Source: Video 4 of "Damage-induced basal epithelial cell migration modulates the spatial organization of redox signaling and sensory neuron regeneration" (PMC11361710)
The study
The authors injure the tail fin of living, anaesthetised zebrafish larvae 3 days after fertilisation, by cutting it or burning it with a fine cautery pen. They film the skin and its sensory axons, and test how early events at the wound relate to later repair.

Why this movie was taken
It compares burns made in two bathing media. Left: control medium (E3, hypotonic to the fish's interstitial fluid). Right: isotonic medium (the standard preparation is E3 with 135 mM added NaCl). Both larvae are Tg(Krtt1c19e:acGFP), in which basal keratinocytes, the deeper skin cells, express GFP (shown in grey-white). A few cells in each panel were coloured yellow by the authors afterwards so that they can be followed; yellow is not a reporter. Spinning-disc confocal, 2 frames per min, for about 1 h after the burn. Each panel has its own clock, apparently min:s; the left one reads 01:42 in the last frame, probably because it restarts after 60 min. Scale bar 20 µm.

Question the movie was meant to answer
How do basal keratinocytes behave in the first hour after a burn, and does the tonicity of the medium make any difference?

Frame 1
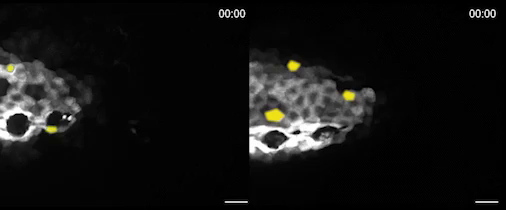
The tail-fin skin of these larvae is a two-layered epithelium: an outer periderm seals the animal from the bath, and GFP-expressing basal keratinocytes lie beneath it on the basement membrane, with sensory axon endings running among the skin cells. The skin normally holds a steep osmotic difference, because E3 (about 10 mOsm) is far more dilute than interstitial fluid (about 270-300 mOsm; PMC7721437). A breach lets the bath dilute that fluid, and in lacerated zebrafish fins basal cells then swell and migrate rapidly. External NaCl also acts there as an ionic, probably electrical, cue that is independent of swelling (PMC7721437). The isotonic medium here is made with NaCl, so it removes both cues while leaving the heat damage; the comparison asks whether the medium drives what basal cells do after a burn.

At time zero both sheets still look largely cohesive, although the interval since the burn itself is not shown. The basal cells pack as a polygonal mosaic, clearest in the isotonic larva, and the GFP-positive tissue tapers to an end at the distal, burned side. Beyond it signal is almost absent, apart from faint specks in the control larva that may be remnants of killed cells; heat probably destroyed cells or their GFP there. Brighter cells surround rounded dark gaps along one side in both larvae, perhaps folded or damaged tissue. Followed cells lie at several distances from the wound, but a single frame cannot yet show movement.

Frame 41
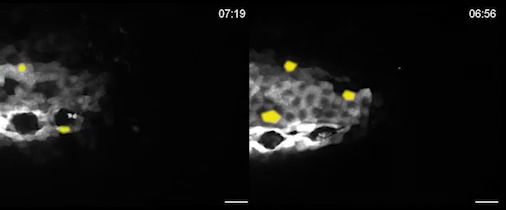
In control medium, the basal keratinocytes have begun moving as a sheet toward the burn. After barely shifting for about two minutes, both followed cells travel distally at roughly 2 µm/min, ending 10-12 µm from where they started, and the front of the tissue advances with them. Simple drift of the fin is unlikely, because the specks beyond the wound hardly move and the rounded dark gaps travel less than the cells and deform. Cells well behind the edge move about as far as the one nearer the wound, so this is collective movement. The sheet also dims and its outlines blur, probably from stretching, swelling or a change in focal depth.

In isotonic medium, the mosaic stays crisp and shifts 2-3.5 µm away from the burn almost as one piece, mostly within the first 3-4 minutes, cells at the wound side included. That is whole-fin settling or slight recoil, with at most about 1 µm of stretch along the imaged sheet, and it is opposite to the control flow. Heat damage alone has therefore not set this sheet moving toward the wound, which fits a trigger supplied by the hypotonic bath, whether osmotic or ionic. Swelling itself is not measured here, and this is one larva per medium.

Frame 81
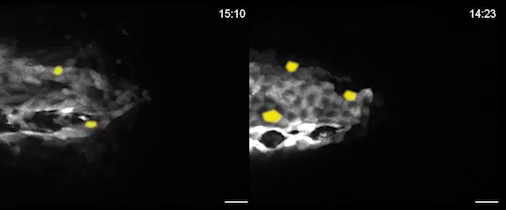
In control medium, the basal keratinocytes speed up and become a converging stream instead of settling. The followed cell farther from the burn quickens from about 2 to 5 µm/min after roughly 10 minutes and travels some 32 µm. The one nearer the wound covers about 24 µm at an average of 3 µm/min. The tissue front advances about 35 µm and narrows to a point, while the specks beside it barely move, so this is not fin drift. Cells behind the front become elongated along the direction of travel, and the rounded dark gaps flatten into slits, so the tissue is being sheared and drawn out lengthwise. The front keeps pace with the rear cell, and by 15 minutes the flow is nearly uniform, about 5 µm/min from far up the fin to near the front. The slower followed cell sits to one side beside a dark gap, so its lag is shear between lanes rather than crowding along the stream. Leading cells pulling and cells throughout the sheet crawling both remain possible; in lacerated fins basal cells extend actin-rich lamellipodia as migration spreads outward from the wound (PMC7721437), but protrusions are not resolved here.

In isotonic medium, the followed cells shift only about 1 µm and the mosaic keeps its shape, so the burn has still not mobilised this sheet.

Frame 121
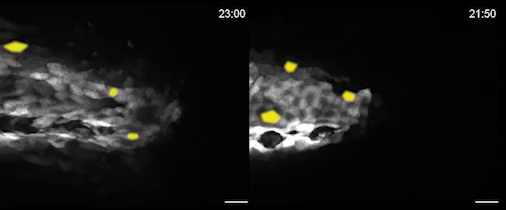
In control medium, the basal keratinocytes keep streaming toward the burn, and the tissue behind is now closing up on its leading edge. The followed cell farther back travels about 52 µm at 6-7 µm/min, the one nearer the wound about 38 µm at roughly 5 µm/min, and the front itself only about 27 µm. The once-pointed front becomes a blunt lobe of small, rounded cells, so tissue is probably crowding or piling up there. A third followed cell enters from farther up the fin at a similar pace, showing that mobilisation reaches well beyond the wound margin. Elongated cells sliding past the dark slits fit continued shear. The specks now shift about 10 µm sideways but only about 5 µm distally, so some sideways movement is whole-fin drift; the distal flow is mostly real, and the two original cells still converge.

In isotonic medium, the followed cells move 1-2 µm at most and the mosaic and gaps persist, so there is no sign of a delayed response.

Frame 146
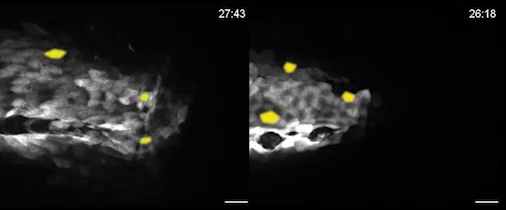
In control medium, the moving basal keratinocytes are now running into tissue at the wound that has nearly stopped, so the sheet is compressing lengthwise. The followed cell farthest up the fin travels about 35 µm (7-8 µm/min) and the middle one about 28 µm, slowing slightly. The one that began nearest the wound covers only about 12 µm and the front roughly 5 µm. The middle cell has drawn level with the cell it trailed. A thin line forms across the flow just ahead of them after about 26 minutes, probably a buckled fold or cells squeezed edge-on. The specks barely shift distally, so the differences in speed are not drift. Rear cells still moving fast while the front stalls suggests that migration is not simply pulled from the margin, and that the front meets a physical barrier or has lost its drive; the movie cannot separate these.

In isotonic medium, followed cells shift about 1 µm and the mosaic is unchanged, so this sheet remains unmobilised.

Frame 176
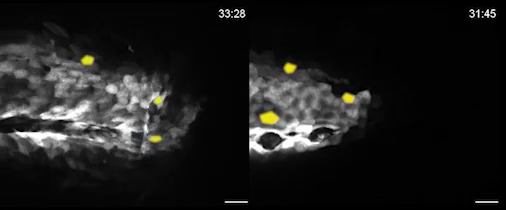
In control medium, the mobilisation of the basal keratinocytes is winding down, and the slowdown has reached cells far up the fin. The followed cell farthest from the burn travels about 29 µm but slows from roughly 6 to 4 µm/min, and shortens from an elongated lozenge to a compact polygon. The two ahead creep about 12 and 9 µm, and the front advances by roughly 10 µm, so it had not truly stalled earlier. The specks stay put, so this is real movement. Rear cells still outpace those ahead, so lengthwise compression continues and probably helps shorten them; easing stretch or fading motility could also contribute.

The transverse line sharpens but moves only a few micrometres. One followed cell passes beyond it and another reaches it, so it is not a complete barrier; it may be a fold in an overlying or neighbouring layer.

In isotonic medium, cells and mosaic are unchanged: over 30 minutes after burning, no delayed migration has appeared.

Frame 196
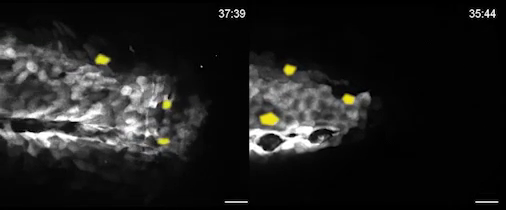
In control medium, the basal keratinocytes keep slowing, and near the wound they now move almost as one block. The followed cell farther up the fin covers about 13 µm, down to roughly 3 µm/min, while the two nearer the burn each move about 8 µm and the front about 6 µm, at 1.5-2 µm/min. Lengthwise compression has therefore eased at the margin but continues farther back: a pair of bright, unmarked cells well behind the followed ones still travels about 20 µm and draws closer together. Those deep cells are slowing too, from nearly 5 to about 3 µm/min, so the deceleration is graded along the fin but already reaches as far as the view extends.

The transverse line fades, yet what remains of it stays within about 2 µm of the same place in the fin while both wound-side followed cells move on beyond it, and cells slow as they cross it. A structure that stands still while cells stream through is probably a fold or step in the tissue rather than a particular group of cells. The followed rear cell lengthens slightly, so its earlier shortening was not progressive.

In isotonic medium, all three followed cells shift sideways together by about 1 µm, which fits drift, and the mosaic remains intact.

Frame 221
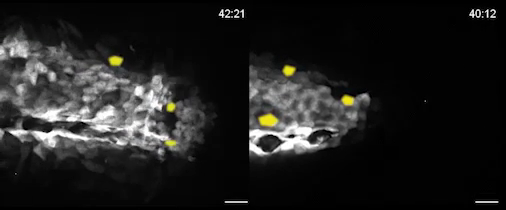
In control medium, the mobilisation is fading deep in the basal sheet as well as at the wound. The farthest-back followed keratinocyte advances about 12 µm (2.6 µm/min), while the two near the burn move only 5-7 µm, little more than 1 µm/min, about as far as the front. A cluster of bright, unmarked cells well behind moves about 7 µm, mostly in the first 2 minutes, so their slowing has become pronounced. Some cells farther back still close on this cluster, so compression persists locally. A lasting mark beyond the tissue stays put, which argues against drift.

The transverse line brightens again and then partly breaks into an irregular patch behind the wound cells, but a stretch of it remains where it stood before. Cells crowding and overlapping at a standing fold or step would give this picture better than a fold that was relaxing. The blunt front now resolves into small, rounded cells, through flattening into focus or continued crowding.

In isotonic medium, followed cells shift together by about 1 µm and the mosaic persists, so at 40 minutes the burn still has not mobilised this sheet.

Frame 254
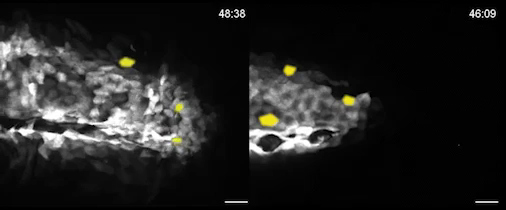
In control medium, the basal keratinocytes have settled into a slow, more even creep as the burned end packs with cells. The farthest-back followed cell advances about 10 µm (1.6 µm/min), and bright, unmarked cells deeper in the sheet cover about 9 µm at nearly the same rate. The steep lengthwise compression there has therefore largely eased. The two followed cells near the wound still move 6-7 µm (about 1 µm/min), while the distal front shows no clear advance, so the remaining crowding is concentrated at the tip.

There, small cells now occupy much of the dark gap behind the blunt front, and the followed cells lie among them. The irregular bright patch sharpens into strands and then opens into separate cell outlines, so much of its brightness came from crowded or edge-on cells. Part of the signal still stands where the transverse line has been, so a fold beneath or above those cells is not excluded. Cells rising into focus could account for part of the filling. Loss of the osmotic cue as the breach reseals is a plausible brake, but no barrier is measured here.

In isotonic medium, followed cells shift by less than 1 µm and the mosaic persists; this sheet remains unmobilised.

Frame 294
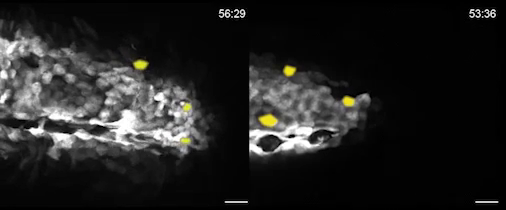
In control medium, the basal keratinocytes hold a slow residual creep that no longer decelerates appreciably, and that flow is spent packing the burned end rather than extending it. The farthest-back followed cell advances about 12 µm at a steady 1.5 µm/min, and the two near the wound move about 8 µm (1 µm/min). The tissue edge makes no clear advance, so they draw closer to it; the fixed mark beyond the tissue again argues against drift.

Packing now extends behind the tip: a dark gap between the rear and wound-side followed cells fills with elongated cells within about four minutes, and rounded, dim cells become distinct in the larger dark area farther up the fin, partly perhaps through focus. The bright strands behind the wound-side cells gather into one compact clump that rides the flow, then shrinks. This could be crowded cells, or a cell rounding up to be extruded, but no extrusion is seen.

In isotonic medium, the followed cells and mosaic are unchanged at almost 54 minutes, making a merely delayed response within the hour unlikely.

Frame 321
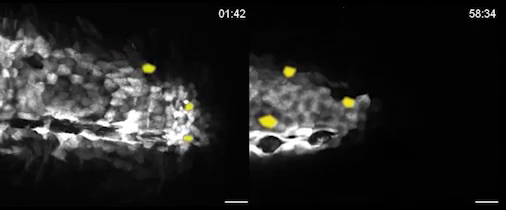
In control medium, the basal keratinocytes end the hour by jamming at the wound while cells farther back still arrive. The rear followed cell advances about 8 µm (1.5 µm/min), but the two near the burn move only 1-3 µm, roughly 0.5 µm/min or less, and the edge not at all, so slowing has resumed at the wound alone. The compact bright clump also closes on the tip, where cells gather into a dense, bright transverse band that probably reflects cells squeezed upright, though a focus shift could brighten it. Behind it a thin line lengthens across the flow, at the same place in the fin where the earlier transverse line stood. That recurrence favours a lasting fold or step in the tissue, over which passing cells brighten or dim, rather than a newly formed buckle. The clump shrinks further without a visible extrusion.

In isotonic medium, all three followed cells shift sideways together by about 1 µm, as in drift, and the mosaic stays intact at almost 59 minutes.

Across the hour, only the sheet in hypotonic medium mobilised. Heat damage alone is therefore not a sufficient trigger here, and the bath supplies the missing cue. Whether that cue is osmotic is not settled: in lacerated fins isosmotic NaCl suppresses basal-cell migration more strongly than other isosmotic solutes with similar swelling (PMC7721437), and each medium is represented by one larva.

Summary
The larval fin epidermis is a sheet of basal keratinocytes beneath a sealing periderm. Where the skin is breached, a hypotonic bath can dilute the interstitial fluid, a known migration cue in injured fins; low external NaCl is a second, swelling-independent cue (PMC7721437). In control medium, the basal cells barely move for about two minutes, then stream toward the burn as a sheet. The flow rises to about 5 µm/min by 11-13 min, nearly uniform along the fin, elongates the cells, and peaks at roughly 6-8 µm/min between about 17 and 28 min. From about 20 min the wound end slows while cells farther back keep their speed, so the sheet compresses lengthwise; deceleration then spreads up the fin. By 48 min cells creep at about 1-1.6 µm/min, and by the end those at the wound move at about 0.5 µm/min or less and are packed into a dense band. The two originally followed cells travel roughly 125 and 165 µm overall, the latter including some sideways fin drift. In isotonic medium, the mosaic persists for almost 59 min; the tissue shifts about 7 µm almost as one piece, partly sideways and partly away from the burn, as expected from drift and settling.

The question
In the first hour after a burn, basal keratinocytes in hypotonic medium migrate collectively toward the wound, quickly and over a long distance, then slow and crowd there. In isotonic medium they stay essentially in place. The movie shows this difference clearly for these two larvae: compare 00:00 with 23:00/21:50 and 33:28/31:45 for the movement, and 48:38/46:09 with the last frames for crowding versus an unchanged mosaic. It answers the causal question only partly. There is one larva per medium, and swelling and periderm integrity are not measured. The added NaCl changes ions as well as tonicity, which matters because in lacerated fins NaCl inhibits basal-cell migration beyond its osmotic effect (PMC7721437). Nor does the movie test whether this migration helps or harms repair.

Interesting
1. Cells move at similar speeds along the fin until about 20 min; then rear cells outrun those ahead (7-8 µm/min against a nearly stalled front at 23-28 min). Motility could be activated deep in the sheet, or cells could be pushed from behind. The speed difference is well supported, its cause is not. Mosaic labelling of lamellipodia, plus Rac or Arp2/3 inhibition in rear cells, would help separate these.

2. The flow takes about 17-20 min to reach its peak, and far up the fin stays near it until about 30 min. In lacerated fins, basal cells swell by about half and shrink back over 15 min (PMC7721437), so a brief swelling pulse would not obviously explain this course. Dilution may spread gradually, or the burned periderm may fail progressively. I am confident of the timing in this larva, but the cause is a guess. Dye entry, cell-volume measurement, and switching at different times to media made isotonic with NaCl or with sorbitol would test it.

3. A thin transverse line appears at about 26 min and, although it fades and returns, stands within a few micrometres of the same place until the end while cells stream through it and slow beyond it. A standing fold or step in the tissue is likely. A companion movie supports this: in another burned larva, the superficial layer forms a transverse groove behind a rim of crowded cells from about 40 min. The shrinking bright clump and final dense band, by contrast, move with or consist of arriving cells; crowding is likely, extrusion is possible, and focus changes could contribute. Z-stacks with membrane and death markers would distinguish them, and later imaging could ask whether this packing affects regrowth or sensory-axon return.

